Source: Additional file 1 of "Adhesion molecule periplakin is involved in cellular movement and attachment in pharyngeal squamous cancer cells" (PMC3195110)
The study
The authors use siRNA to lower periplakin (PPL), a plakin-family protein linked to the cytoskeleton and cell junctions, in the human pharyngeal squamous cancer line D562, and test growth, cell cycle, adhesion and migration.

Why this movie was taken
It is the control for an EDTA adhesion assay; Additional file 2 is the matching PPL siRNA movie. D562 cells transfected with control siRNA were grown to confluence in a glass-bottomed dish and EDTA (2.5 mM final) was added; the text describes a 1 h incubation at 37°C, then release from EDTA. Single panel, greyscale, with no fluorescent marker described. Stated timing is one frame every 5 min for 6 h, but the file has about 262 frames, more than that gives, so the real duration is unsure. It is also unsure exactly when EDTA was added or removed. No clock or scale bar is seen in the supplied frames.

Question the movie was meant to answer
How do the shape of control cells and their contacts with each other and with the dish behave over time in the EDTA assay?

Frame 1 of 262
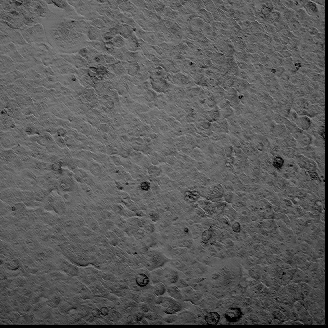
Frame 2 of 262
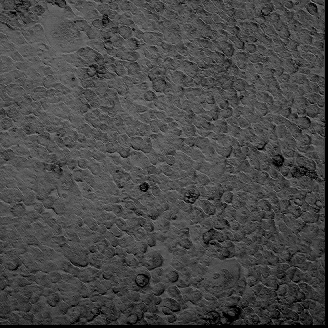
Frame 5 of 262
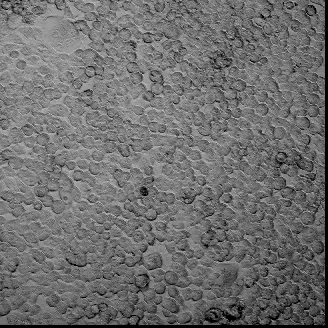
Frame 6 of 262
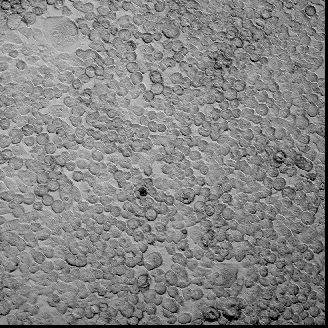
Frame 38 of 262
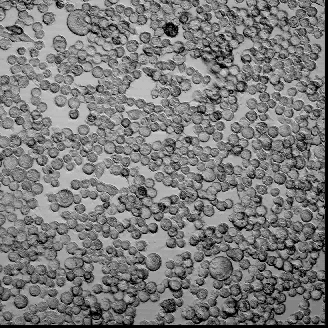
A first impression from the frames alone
A dark cell already present before EDTA appears to seed a clump that keeps its address to the end. Seen: a compact, strongly refracting cell left of centre at frame 1 stays almost in place through rounding (to frames 45-53). A dark core at that spot gains neighbours at frames 60-83 and is ringed by round cells at frames 90-112. A clump, again dark-cored at about frames 172-187, stays within a few cell widths until frame 262. The notes describe the knot but do not link it to this cell. Known: dying cells can expose adhesive or phagocytic signals. Inference: a sticky, dying or unusually well-anchored cell may nucleate aggregation, so clump sites may be partly set before EDTA. Continuity is weakest at about frames 68-90 and 120-172, so the late core may be a different cell.

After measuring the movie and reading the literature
One dark cell joins a clump, unproven seed
One dark, possibly dying cell already present before the sheet came apart can be followed into a clump of rounded cancer cells, but the ten most conspicuous early cells do not mark where clumps later form, so there is no sign that such cells seed them.

What is missing comes first. No death marker, depth information or labelled seeding exists, so whether the dark cell is dying or sticky is untested. The test that could be run, whether early dark cells predict later clumps, came out against seeding.

The first reader saw a dark cell in the intact sheet and a dark-cored clump later near the same place. For one of ten conspicuous frame 1 objects the link is real through the first third of the movie. The body stays among the five darkest spots sampled in the field, with no darker rival within 14 px, and moves 0.83 px per frame on average, though the tracker's small window partly forces small steps. It merges with other dark material after about frame 75. I accept one object to about frame 80, probably 90. Between frames 128 and 168 the core resolves into several ordinary rimmed cells, then darkens again, so the late core cannot be called the same cell.

Close up, the dark body lies beside, on or in a paler round cell at about frames 17 to 66. I first read this as a corpse carried by a host. A further test weakened that: the rim covers one side only, and the partner persists no better than most neighbours (68th to 71st percentile at frames 36-56, 92nd at 66), while other neighbours persist as well or better.

Seeding fares no better. The ten objects do not predict clumps at frames 84 to 235 (p = 0.17 to 0.85). An excess at frames 15 to 50 may be the objects' own darkness. The ten strongest clumps lie no nearer to them than random points do (p = 0.84). Around the focal cell the darkness-based crowding score is average to frame 50, 82nd to 83rd percentile at frames 60-92, 53rd to 64th at 100-140 and 69th to 82nd later; its edge score is lower. Its displacement is ordinary. The clump is among the steadier of twenty, but clump positions persist in general. In the knockdown movie ten objects give no late prediction either, and a dark speck joins a group without visibly organising it. A weak effect remains possible.

The source paper reports rounding and recovery, and Figure 3 shows clumps at 6 h without comment. Aggregation of detached cancer cells and engulfment of dead cells are known. What is left is one dark cell followed into one clump.

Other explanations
1. The dark cell is a sticky seed (first reader), about 10%. For: the clump forms around it; dark ring score 82nd-83rd percentile at 60-92 and 69th-82nd at 172-261; its near neighbours keep their places unusually well by frames 56-66 (two sectors at the 94th percentile at 56, one at the 98th at 66). Against: dark ring score 46th-51st percentile at frames 15-50 and 53rd-64th at 100-140, with edge scores lower (25th-73rd); ten objects do not predict clumps at 84-235 (p 0.17-0.85), nor do the top three (p at least 0.13). An early excess at frames 15-50 (darkness score, top three p 0.002-0.011, also ten objects p 0.03-0.04; texture, top three p 0.017 at 15-25) may come from the objects' own darkness, which the score does not remove.
2. Carried on or swallowed by one neighbour, about 10%. For: off-centre pale rim. Against: rim incomplete and partner not specially persistent.
3. Unusually firm anchorage, about 3%. Against: ordinary displacement.
4. Coincidental overlap with a clump passing over it, about 7%. Against: the body moves with the group at frames 73-90.
Separate question, identity swap: not before about frame 80; likely (about 75%) for frames 128-262, compatible with any of the above.

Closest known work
Nearest opened: PMC8074759, detached A549 lung cancer cells aggregate through actin-rich protrusions. Same: aggregation after loss of attachment. Differs: live-cell mechanism, non-adhesive dish, no dead seed.
PMC6695441 (opened): 21 normal cell lines engulf heat-killed necrotic cells. Same: dead cell held by a living one, if our dark cell is dead. Differs: stained cells, no EDTA, no clumps.
PMC4609350 (opened): cell-in-cell events in head and neck and other cancers; requires total encirclement, a half-moon host nucleus and a round inner cell. The movie shows no total encirclement.
PMC5241920 and PMC6796833: listings only, on cell-in-cell structures and engulfment of dying cells.
Searches for dead cells seeding aggregates gave no match in titles or openings. Left as new: only that one pre-existing dark cell was followed into one clump.

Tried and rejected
Duplicate or drifting frames: none found.
Static-position clump scores supplemented by tracked ring scores because cells move about 15 px.
Early objects as predictors: no late effect in two scores and four windows. The underlying score does detect visible clumps (focal clump second at 100-112, first at 172-187).
Reverse test: ten strongest clumps lie a median 49 px from the nearest frame 1 object, random points 41 px, p = 0.84; 2 of 10 lie within 21 px, including the focal one.
My own idea that one host cell carries or engulfs the dark body: narrowed after a check, since the rim is partial and the partner persists no better than ordinary neighbours.
Other early dark cells by eye: (164,278) and (284,143) lose their distinct look by about frames 10-20; (195,191) can be followed as a textured spot into a group by about 70-90, not securely.
Additional file 2: ten frame 1 objects, no late prediction (p at least 0.39 at 84-235); a speck near (182,150) drifts into a group without visibly organising it; a granular patch moves and spreads.

